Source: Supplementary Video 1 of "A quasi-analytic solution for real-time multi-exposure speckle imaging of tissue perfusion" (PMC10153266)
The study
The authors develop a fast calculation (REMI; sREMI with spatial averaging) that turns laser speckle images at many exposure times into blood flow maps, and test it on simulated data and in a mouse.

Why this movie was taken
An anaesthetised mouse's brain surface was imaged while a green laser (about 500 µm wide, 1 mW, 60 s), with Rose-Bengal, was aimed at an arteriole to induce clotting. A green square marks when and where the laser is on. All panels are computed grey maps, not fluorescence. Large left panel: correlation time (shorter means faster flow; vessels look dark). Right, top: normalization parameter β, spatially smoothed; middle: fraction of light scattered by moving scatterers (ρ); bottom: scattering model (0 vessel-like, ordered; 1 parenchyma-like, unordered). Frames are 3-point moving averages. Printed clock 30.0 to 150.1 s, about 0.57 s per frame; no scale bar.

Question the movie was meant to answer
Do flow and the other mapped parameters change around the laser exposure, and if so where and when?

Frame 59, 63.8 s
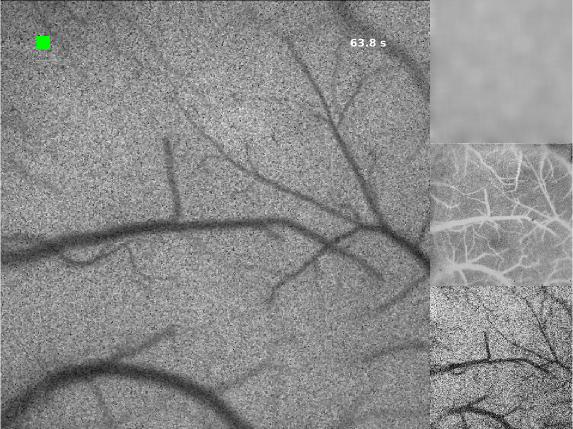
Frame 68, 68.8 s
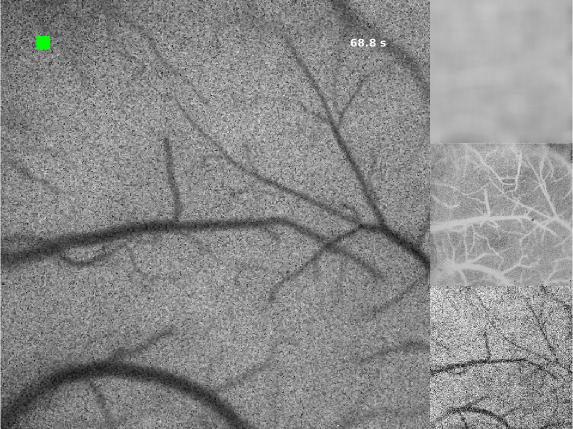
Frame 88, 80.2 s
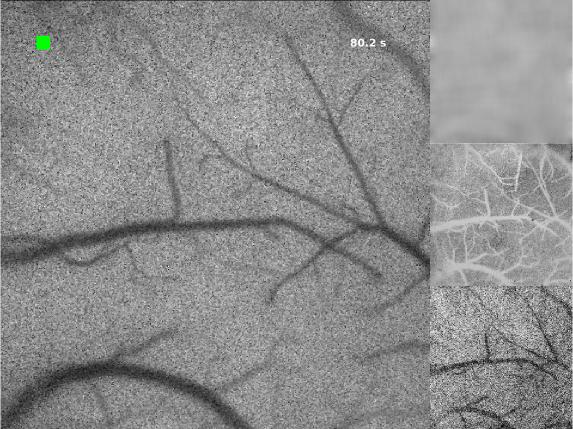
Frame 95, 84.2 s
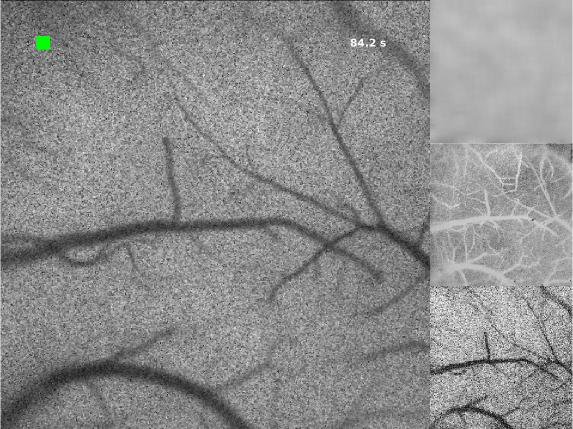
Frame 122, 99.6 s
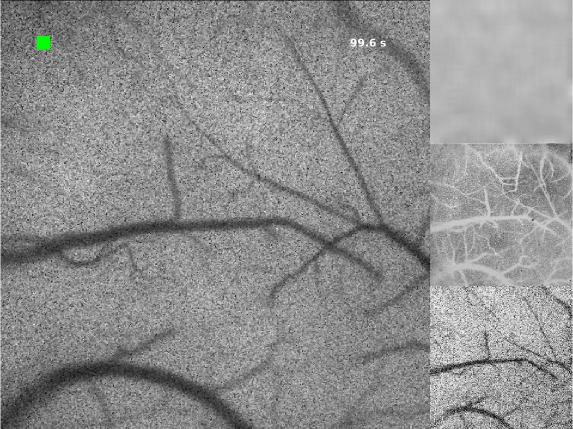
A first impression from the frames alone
The response does not scale with delivered light energy when set against the 2 mW sister movie. In this movie the marker stays on from about 63.2 to 121.0 s, so 1 mW delivers about 58 mJ. The branch still loses only about a fifth of its contrast and stays continuous. My notes say that in the sister movie the same branch vanished within about 10 s at 2 mW, or about 20 mJ. Total dose therefore does not predict the outcome. A threshold race would explain this: platelets accrete on injured endothelium while flow, antioxidants and endothelial inhibitors clear or limit them, so a slower insult reaches balance instead of occlusion. Beam alignment, circulating dye level or injury left by an earlier exposure could also differ, because the brain lies differently in the two files.

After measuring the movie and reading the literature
Weak light slows, later stronger light blocks vessel
In one mouse, about 58 s of 1 mW light only slowed a dye-loaded brain arteriole, while 2 mW closed the same arteriole within 10 seconds some 26 minutes later; because the tissue had already changed before the second exposure, this single pair cannot show that power matters more than total light energy.

The decisive test, equal energy at different power on fresh vessels, is absent and cannot be run from these files. What exists is one arteriole in one mouse, exposed once at each power, weak light first.

As a description, the first reader is largely right. The two movies overlay as one field. At 1 mW for about 58 s the target trunk loses 5-10% of its contrast and one side twig about 27%; 'a fifth' averages unequal parts. At 2 mW, 3 of 3 target segments lose half their contrast in 5-6 s and 90% in 7-9 s. At 10 or 20 mJ within each exposure the 1 mW vessel is unchanged while the 2 mW vessel is at least half gone; a reference arteriole and vein lose nothing. One remote thin venule also dipped, so the twig figure is softer than the trunk collapse.

The conclusion that total dose does not predict outcome does not follow. The paper states that 1 mW came first and 2 mW followed at about 1,640 s on its Figure 4D axis. By the time this arteriole half-closed it had received about 68 mJ, more than the 58 mJ that left it open. A cumulative-injury rule survives.

The tissue was also no longer fresh. Scattering loss at the target persisted to the end of the 1 mW movie. Just before the 2 mW light, after fitting the display change on far tissue, the target patch was lower in dynamic scattering and slower than expected, beyond all 293 random far discs in scattering; the same test detects the obvious final lesion. Against a simple reading, a patch about 0.7 mm away had changed as much, so the 1 mW light cannot be blamed for all of it, and target flow itself was near baseline before 2 mW in Figure 4D, with similar trunk contrast in both movies. Whether dye was given again is not stated. Aim looks similar early and less so late, judged only from tissue response.

Seen: slow partial loss, then fast full loss, in already altered tissue. Untested: dose, power, dye, aim, and any platelet or endothelial mechanism. A clearance race remains plausible. A light-flux threshold for vascular occlusion is already stated for vascular photodynamic therapy, irradiance-dependent stasis is known in tumours, and cortical injury rises with dose at fixed irradiance. I found no equal-energy test in cortical arterioles, in limited searches. The source already reports and plots both outcomes; what is left is arithmetic on one confounded pair. Interest is low, and the reader's proposed randomised experiment is the right one.

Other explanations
1. Clot growth against clearance, with a power threshold as the main cause (first reader): about 25%. For: slow partial loss at 1 mW with some return after light-off (twig 0.70 to 0.82), rapid runaway at 2 mW, near-normal trunk flow before 2 mW. Against: no measurement here separates it from history; the scattering patch does not recover within the movie. Platelets, antioxidants and endothelial inhibitors are not imaged.
2. More dye at the second exposure through re-injection: about 10%. The supplement describes a 50 uL injection and does not say whether it was repeated. Without re-injection dye should have fallen, favouring the power reading; another protocol reports usable dye over an hour after one injection.
3. Better aim at 2 mW: about 5%. Fitted centre of scattering loss: 1 mW (378,157) early, drifting to (406,175); 2 mW (370,153) early, drifting to (361,148). Early offset about 9 px, about 45 um at about 5.1 um/px (my reading of the Fig. 4 bar); later offset about 50 px, about 250 um, which counts for misalignment. These maps show response, not light.
4. Unrecorded event between exposures: about 5% as main cause. The off-target patch (250,90) shows that tissue changed for reasons the movies do not record.
5. Power not exactly doubled ('~1-2 mW', ND filters): minor.

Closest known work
Nearest: PMC10153266 (source; section 5.1 onward, Fig. 4 and supplement text read): same vessel, both outcomes and order reported and plotted. Left as new: only the energy arithmetic.
PMC2858664 (passages read): vascular photodynamic therapy in mouse ear tumour; states a threshold light flux of 120 mW/cm2 for complete vascular occlusion (data not shown), so a flux threshold is already stated. Differs: Tookad, tumour vessels.
PMC7353010 (passages read): higher irradiance induces reversible flow stasis, lower irradiance can preserve perfusion. Differs: tumour therapy.
PMC9174889 (passages read): Rose Bengal cortex at fixed 7 mW/mm2 for 1, 2 or 5 min; injury rises with light dose. Differs: duration varied, not power at equal dose.
PMC6992450 (passages read): single pial arteriole, 0.6 mW in a 6 um spot, re-illumination after reperfusion, dye present for over an hour. Differs: no power series in passages read.
PMC11277306 (passages read): transient photothrombosis with LSCI feedback; spot size at constant power density determines clot duration. Differs: spot size.
PMC10581236 (passages read): two-photon capillary clots, often transient. Differs: vessel type and excitation.

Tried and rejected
Drift, repeated frames, splicing: drift <=0.2 px, no identical neighbouring frames. Whole-field or display change as cause of vessel loss: rejected, reference arteriole and vein keep contrast. Different brain placement: fields register. Gross misalignment at 1 mW: not favoured, though the late centre is about 50 px away. Temporal smoothing: cannot turn a slow 5-27% decline into an 8 s collapse. Attributing the pre-2 mW target change wholly to the 1 mW light: dropped, since an off-target patch changed as much. Simple brightness ratios between movies were replaced by a fit to far tissue with a random-disc null. Absolute flow was not derived, because the movie grey scales are undocumented. Fig. S5 image: not available.

